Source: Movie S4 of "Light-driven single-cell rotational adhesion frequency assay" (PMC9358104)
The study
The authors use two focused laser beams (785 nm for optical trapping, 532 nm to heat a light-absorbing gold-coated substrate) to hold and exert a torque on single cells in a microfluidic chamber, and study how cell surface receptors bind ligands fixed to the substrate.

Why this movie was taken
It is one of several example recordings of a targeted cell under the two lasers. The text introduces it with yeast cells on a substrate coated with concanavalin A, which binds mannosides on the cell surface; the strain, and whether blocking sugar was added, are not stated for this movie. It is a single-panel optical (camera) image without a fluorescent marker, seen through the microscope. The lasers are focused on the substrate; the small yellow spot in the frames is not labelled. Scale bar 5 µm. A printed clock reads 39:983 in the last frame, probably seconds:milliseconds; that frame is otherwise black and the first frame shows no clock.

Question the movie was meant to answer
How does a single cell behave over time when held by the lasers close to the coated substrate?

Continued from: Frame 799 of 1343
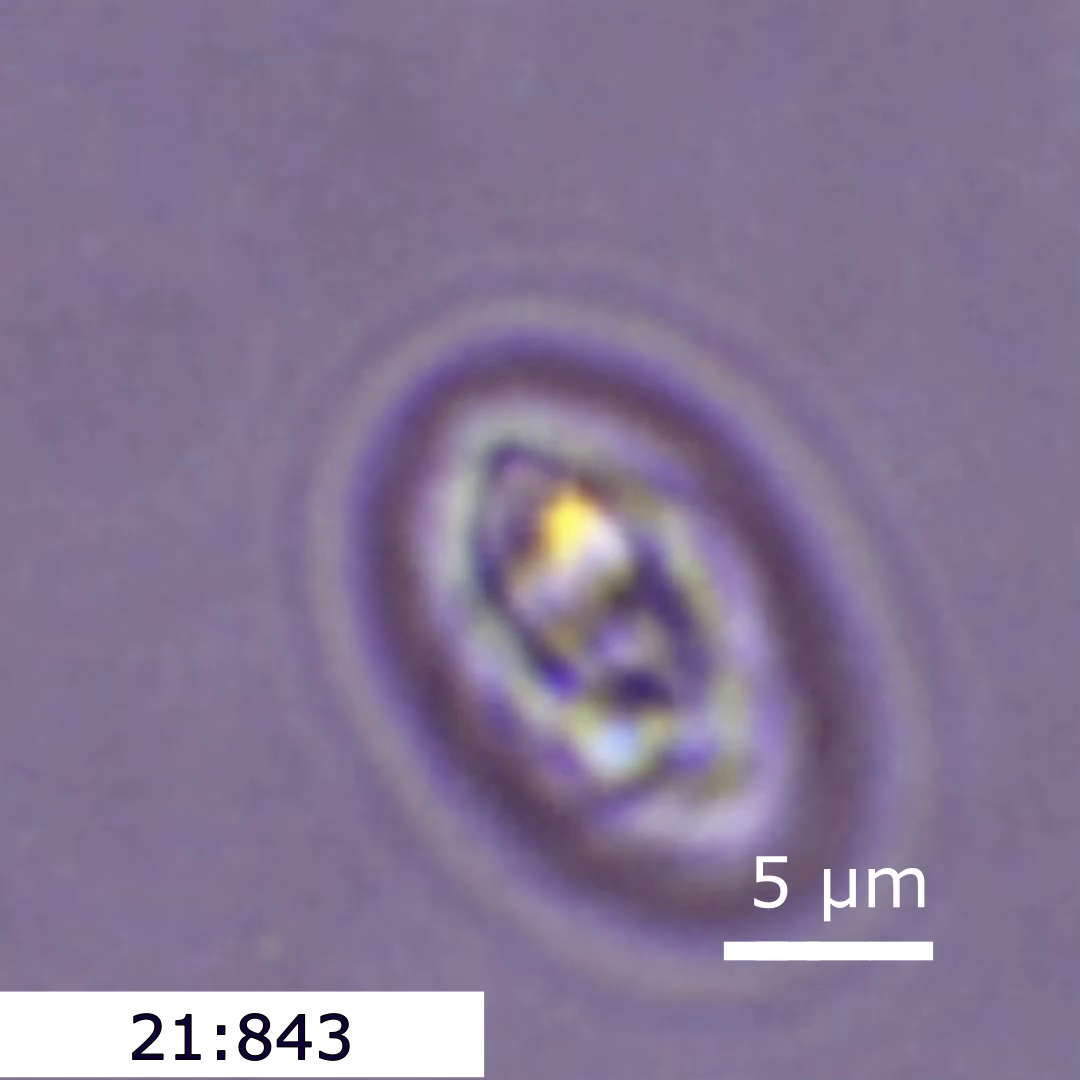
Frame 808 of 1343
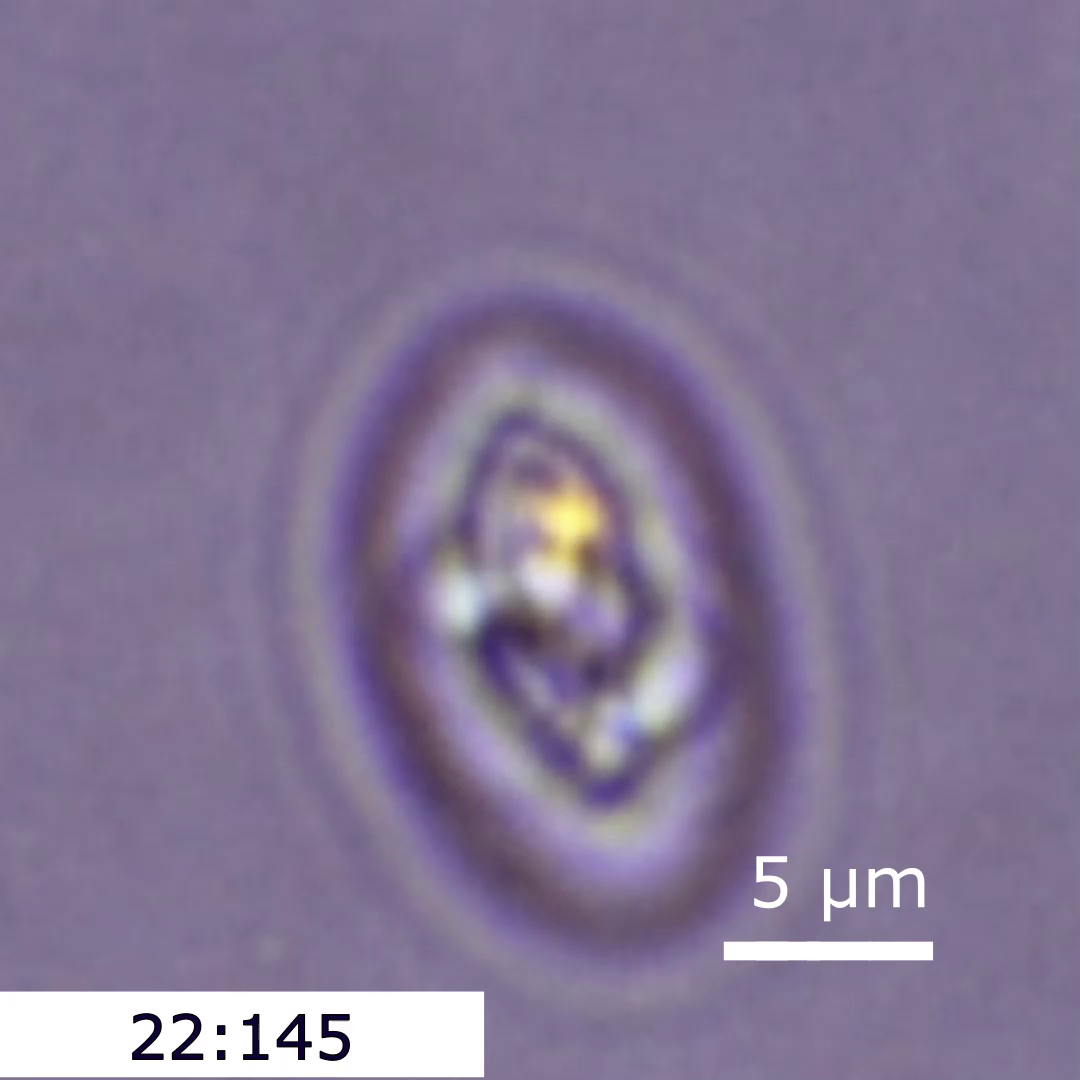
The clockwise kick continues, but the cell has stopped sliding outward and now pivots about its trapped end. Its long axis turns roughly another 15–20° in 0.3 s, bringing the reversal to about 45° and well beyond the earlier kick of about 30°. The end near the spot shifts little while the far end sweeps about 2 µm sideways, and by the last moment the cell begins to slide back. The trap probably holds the near end while heat-driven flow or an uneven optical force pushes the rest; a few mannoside–concanavalin A bonds beneath that end could also act as a pivot.

The cell keeps rolling. A refractile body beside the spot crosses to one flank within about 0.2 s, and a second, farther along, moves from near the midline to the opposite flank. Both then linger at the edges, as organelles on opposite faces of a rolling cell would. This matches a quarter-turn at the earlier pace of about one turn per second. Firm bonding should brake this roll, so any attachment is probably sparse or short-lived.

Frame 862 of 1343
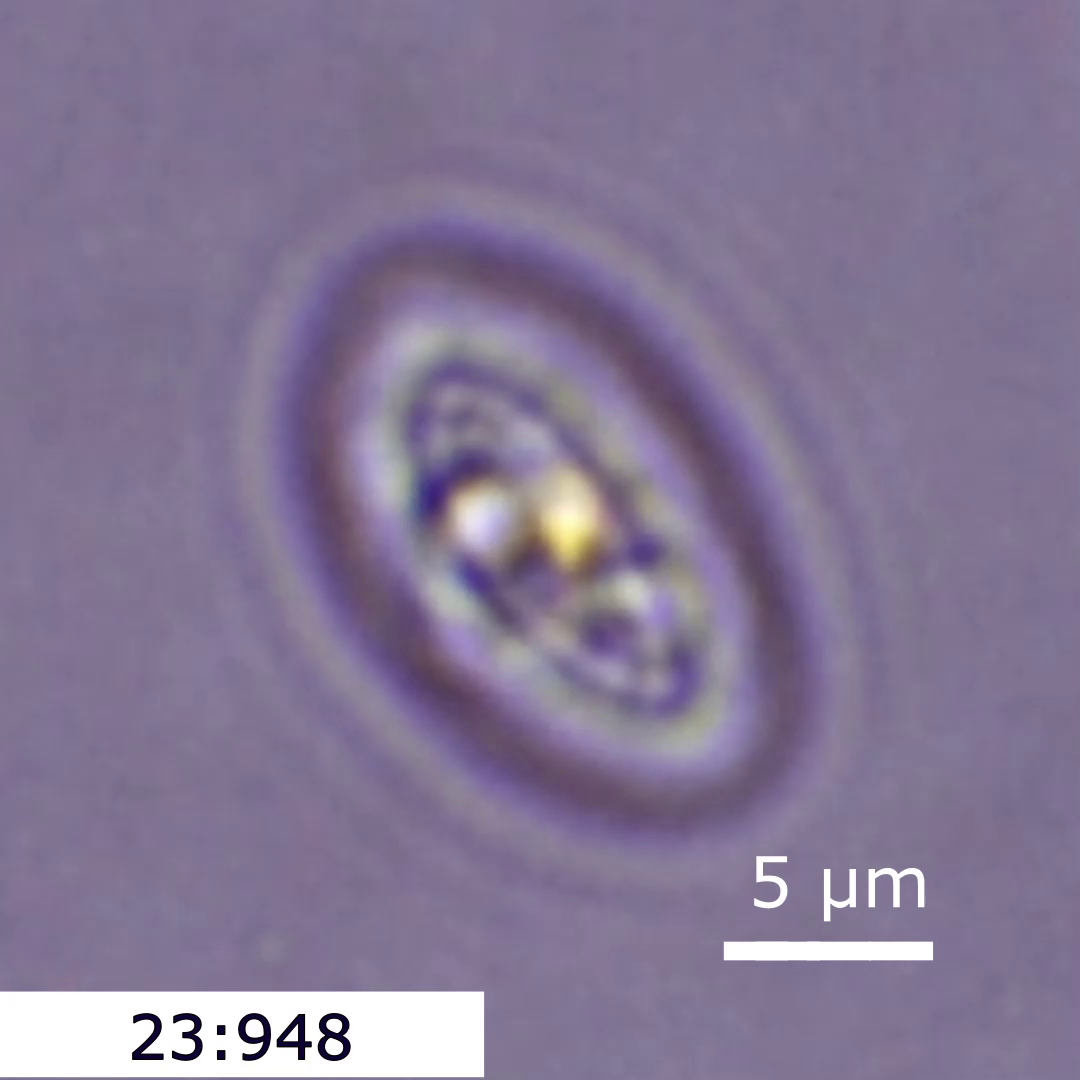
The trap pulls the cell back over the spot, ending the kick and showing that its trapped end was not anchored. The clockwise swing gains only about another 5° by 22.4 s, while the cell slides lengthwise about 2.5 µm and is nearly centred by 22.7 s. Its long axis then swings counterclockwise by roughly 25°, mostly before 23.3 s, and slows to a creep. The recovery after the kick at about 11.5 s looked much the same, which favours a repeating optical and heat-driven instability over chance rupture of mannoside–concanavalin A bonds. It also weakens the idea that bonds formed the pivot.

The roll continues throughout. The refractile bodies return to the same places every 1.0 s, before, during and after recentring. This is slightly quicker than the 1.1 s per turn seen near 19–20 s, but the cell now points along a different heading, and the roll had this same pace when it last did so. A roll this regular shows no sign of braking by adhesion.

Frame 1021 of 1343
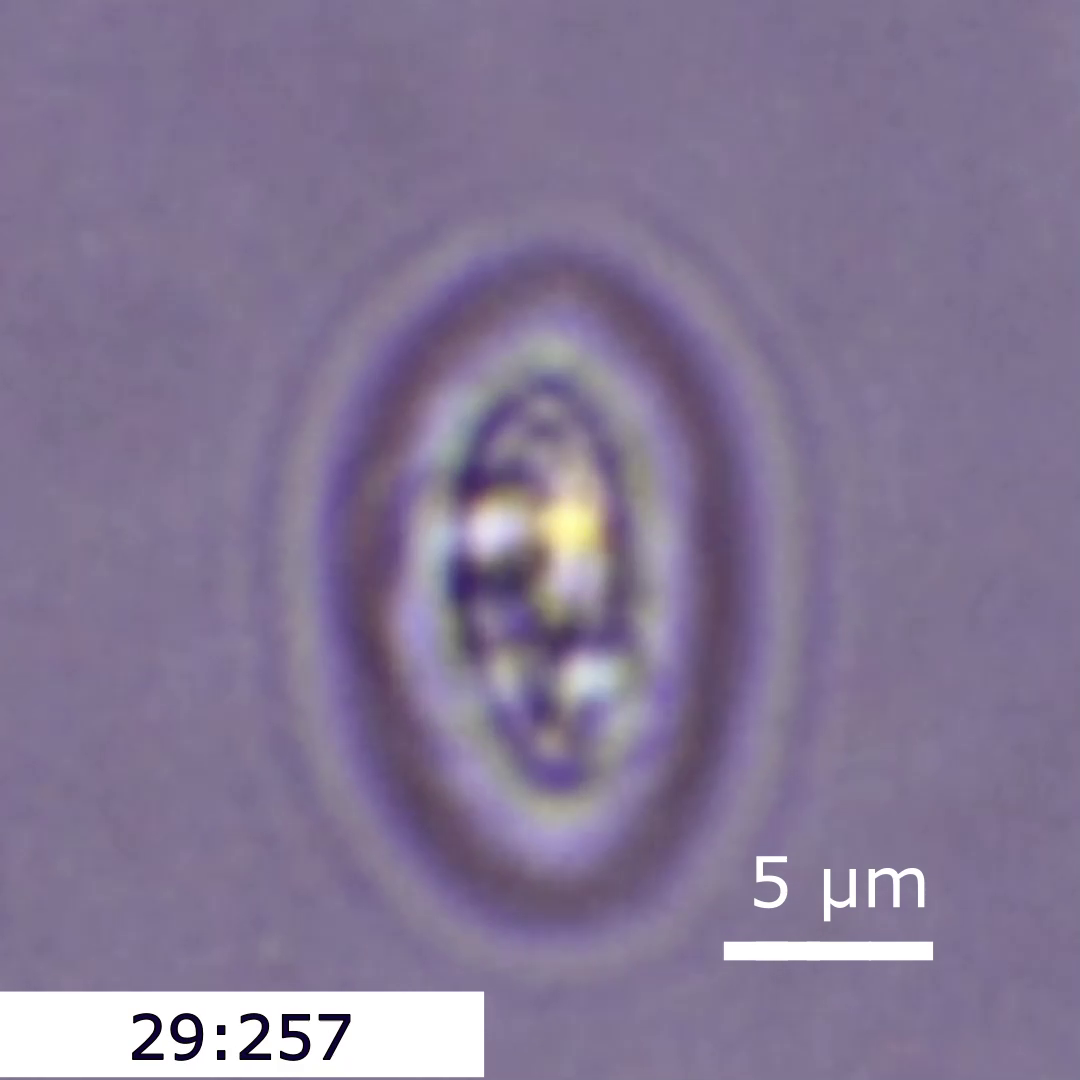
The cell goes through a third reversal, so neither its pause nor its spin direction is stable under the lasers. Its long axis first creeps counterclockwise by a net 15–20° over 3 s, after a small slip back near 24.3 s. It then swings clockwise by roughly 50° between 27.5 and 29.3 s, in two steps with a brief halt at about 28.3–28.6 s. Each step comes with a lengthwise slip, first to more than 2 µm off-centre and, after partly sliding back, to nearly 2 µm again. The first slip begins before the axis turns. This repeat favours a recurring trap instability, probably the cell turning slowly until optical and heat-driven torques tip over. The gap since the last kick, about 6 s rather than nearly 10 s, shows that it is not clocklike, so occasional rupture of mannoside–concanavalin A bonds remains possible.

The roll varies in rate but does not stop. The refractile bodies return about every 1.1 s from 24.5 to 26.5 s, while the axis points near its usual resting heading, and about every 0.95–1.0 s during the kick. Such heading-linked changes have now recurred and do not look like adhesion.

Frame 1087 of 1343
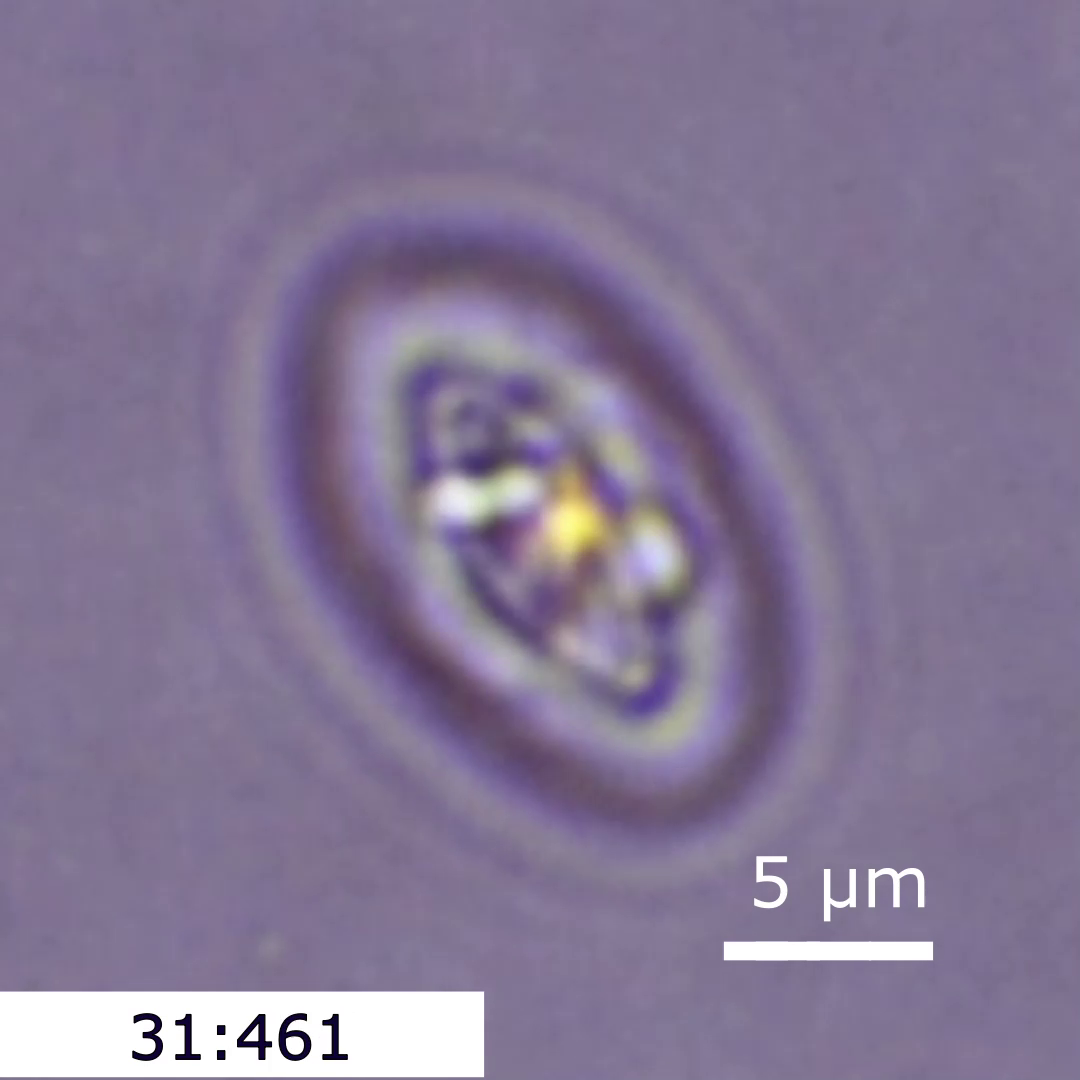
The cell ends its third kick, recentres and resumes a counterclockwise spin, so the laser torque still outweighs any adhesion. Its long axis goes a few more degrees clockwise, mostly before 29.7 s, and the cell slides back over the spot by about 30.0 s. It then swings roughly 40° counterclockwise in 1.5 s, at a fairly steady 25° or so per second. This matches the original spin and exceeds earlier recoveries without yet slowing to a creep. The slow creep between kicks therefore does not mark lasting adhesion; optical and heat-driven torques probably depend on the cell's orientation and position in the trap.

Rolling continues alongside. The paired refractile body and the single body farther along swap flanks and return every 0.9 s or so around 29.5–30.5 s, lengthening to about 1.0 s by the end. The roll is quickest while the axis passes through the heading at which it was also quickest, near 0.9 s per turn, during the first spin. The later slowing thus probably follows the changing heading, although brief mannoside–concanavalin A bonds could add a little drag unseen.

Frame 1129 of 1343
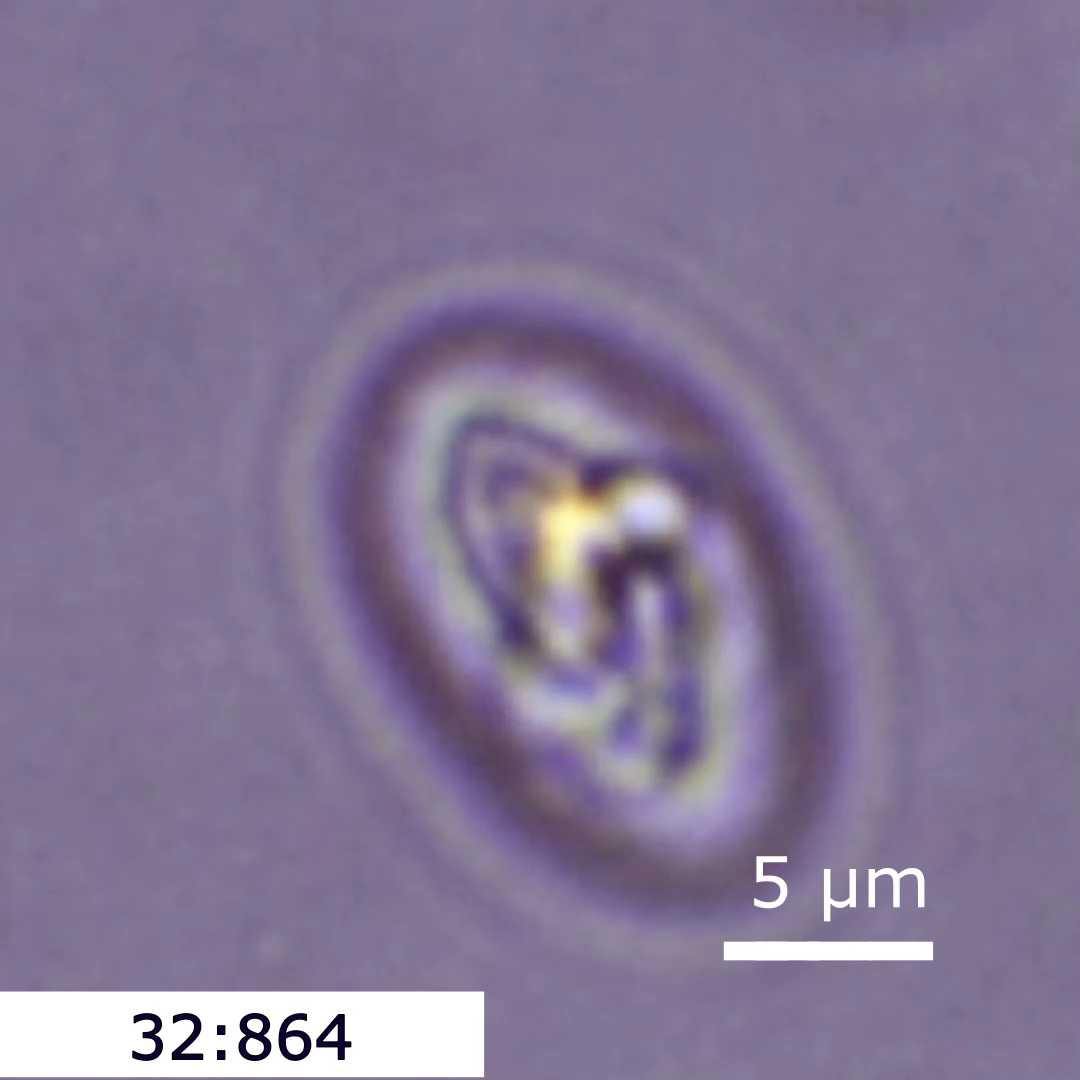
The trap loses its central hold and a fourth clockwise kick begins. The cell's counterclockwise spin hesitates at about 31.5–31.8 s, then carries the long axis another 15° or so by 32.5 s, where it turns round sharply. From there the axis swings nearly 20° clockwise in about 0.3 s, while the cell slips lengthwise from near the centre to almost 2 µm off. Slip and swing start within about 0.1 s of each other this time, so their order does not show which drives the other. The heading at which the axis turns back is close to that of the earlier kicks, which favours a loosely trapped, elongated cell tipping out of balance, though rupture of a few mannoside–concanavalin A bonds could also start the slip.

Rolling does not stall with the spin. The paired refractile bodies leave one flank, cross the midline and return with the single body opposite after about 1.0 s, then begin the same sequence again. Such continued turning argues against broad adhesion. Part of a dark ring enters at the edge of view, possibly another cell drifting nearby, still too far away to suggest contact.

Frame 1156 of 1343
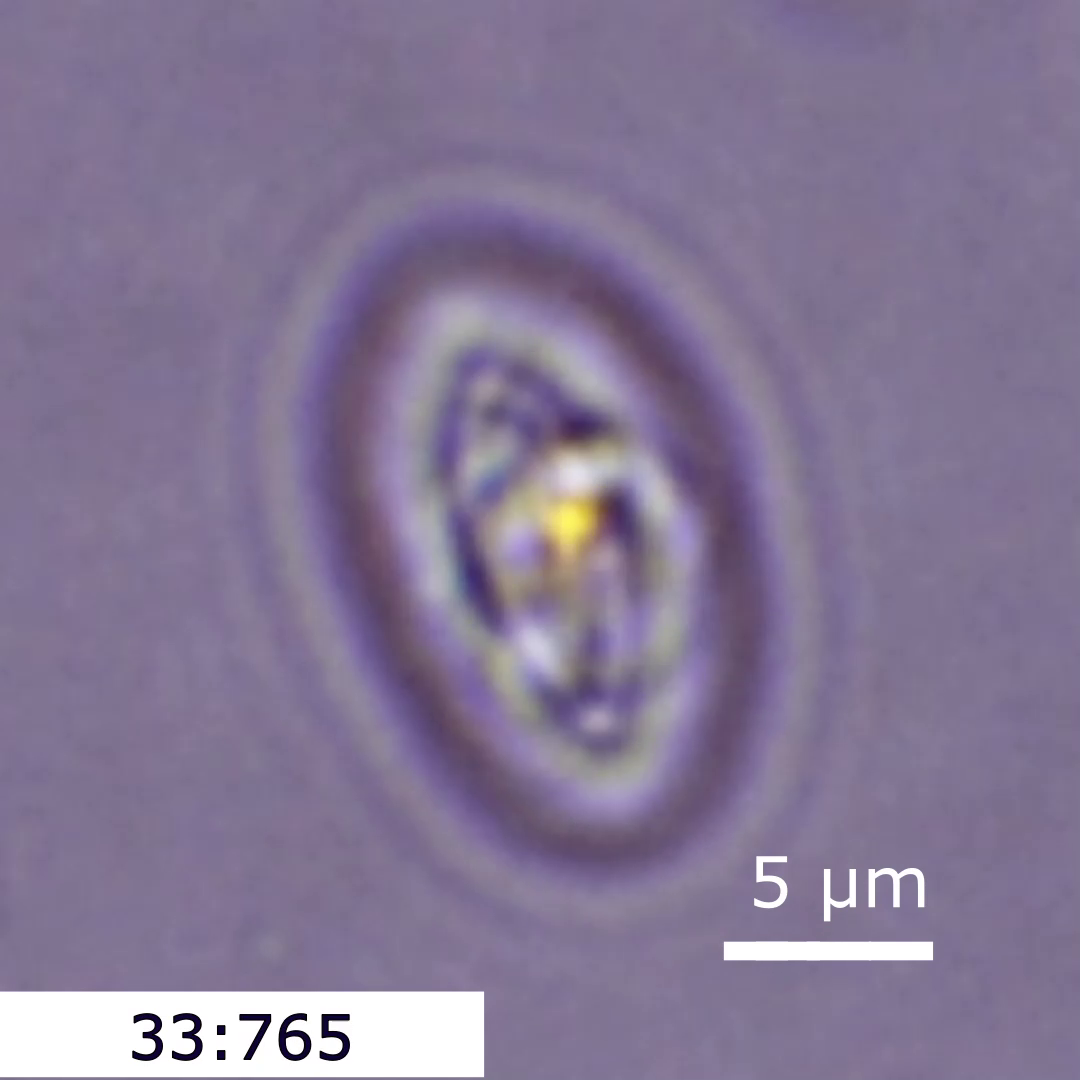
The trap ends the fourth kick and recaptures the cell within about half a second, again without any sign of firm anchoring. The long axis swings roughly another 15° clockwise, mostly by 33.2 s, while the cell is about 2 µm off-centre. It then slides back lengthwise and is nearly centred by about 33.5 s. From then on its angle changes by only a few degrees, so the counterclockwise spin has not clearly resumed. The swing stops before the cell has fully recentred, which fits the idea that displacement helps drive the reversal, but timing alone does not prove it.

The roll passes through the kick almost unaffected. The refractile bodies swap flanks by about 33.4 s and are nearly back by 33.8 s, at roughly 0.95 s per turn against about 1.0 s before the kick. Sudden release of a cell braked by mannoside–concanavalin A bonds would probably have sped up the roll more than this. The small change matches the quicker roll seen whenever the axis points this way. This favours a trap instability that mainly disturbs in-plane spin, although a few weak bonds could go unnoticed.

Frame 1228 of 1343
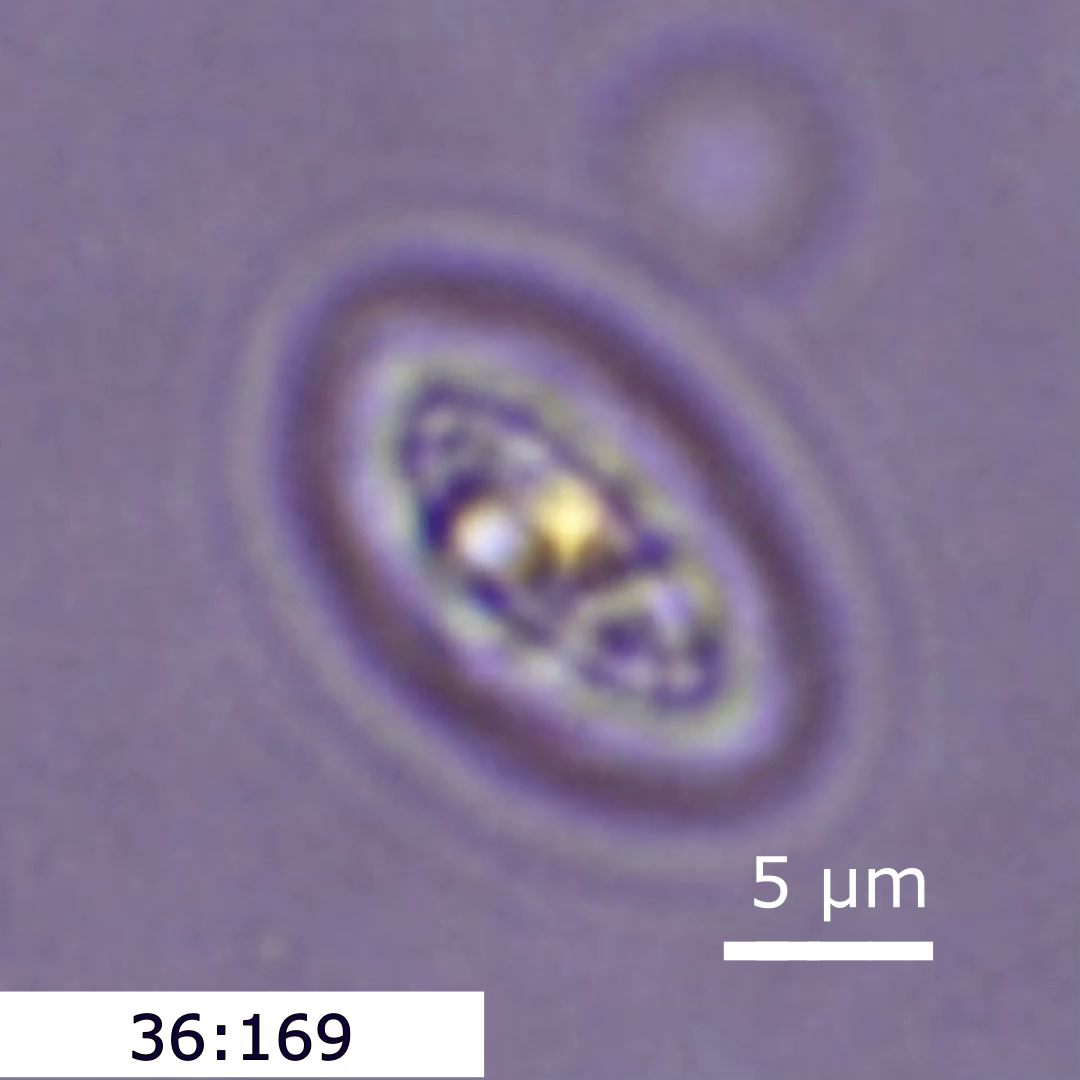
The recaptured cell resumes its counterclockwise spin unevenly and stays nearly centred over the spot, still without firm adhesion. Its long axis swings roughly 15° by 34.6 s, slips slightly back for about half a second, then advances again, for a net gain of about 25°. Rolling continues through the hesitation, so a torque that varies with orientation explains it more simply than bonding, although brief mannoside–concanavalin A bonds could add drag.

The refractile bodies pass through their full sequence and back about every 1.0 s, lengthening toward 1.1 s as the axis nears its usual resting heading. The organelles return to their places each time, as they would if carried round with the whole cell.

The object glimpsed earlier proves rounded and blurred, probably another cell at a different height. It closes from nearly 14 to about 10 µm between centres, perhaps drawn by heat-driven flow or simply drifting. No contact is evident, so the spin need not yet reflect a neighbour.

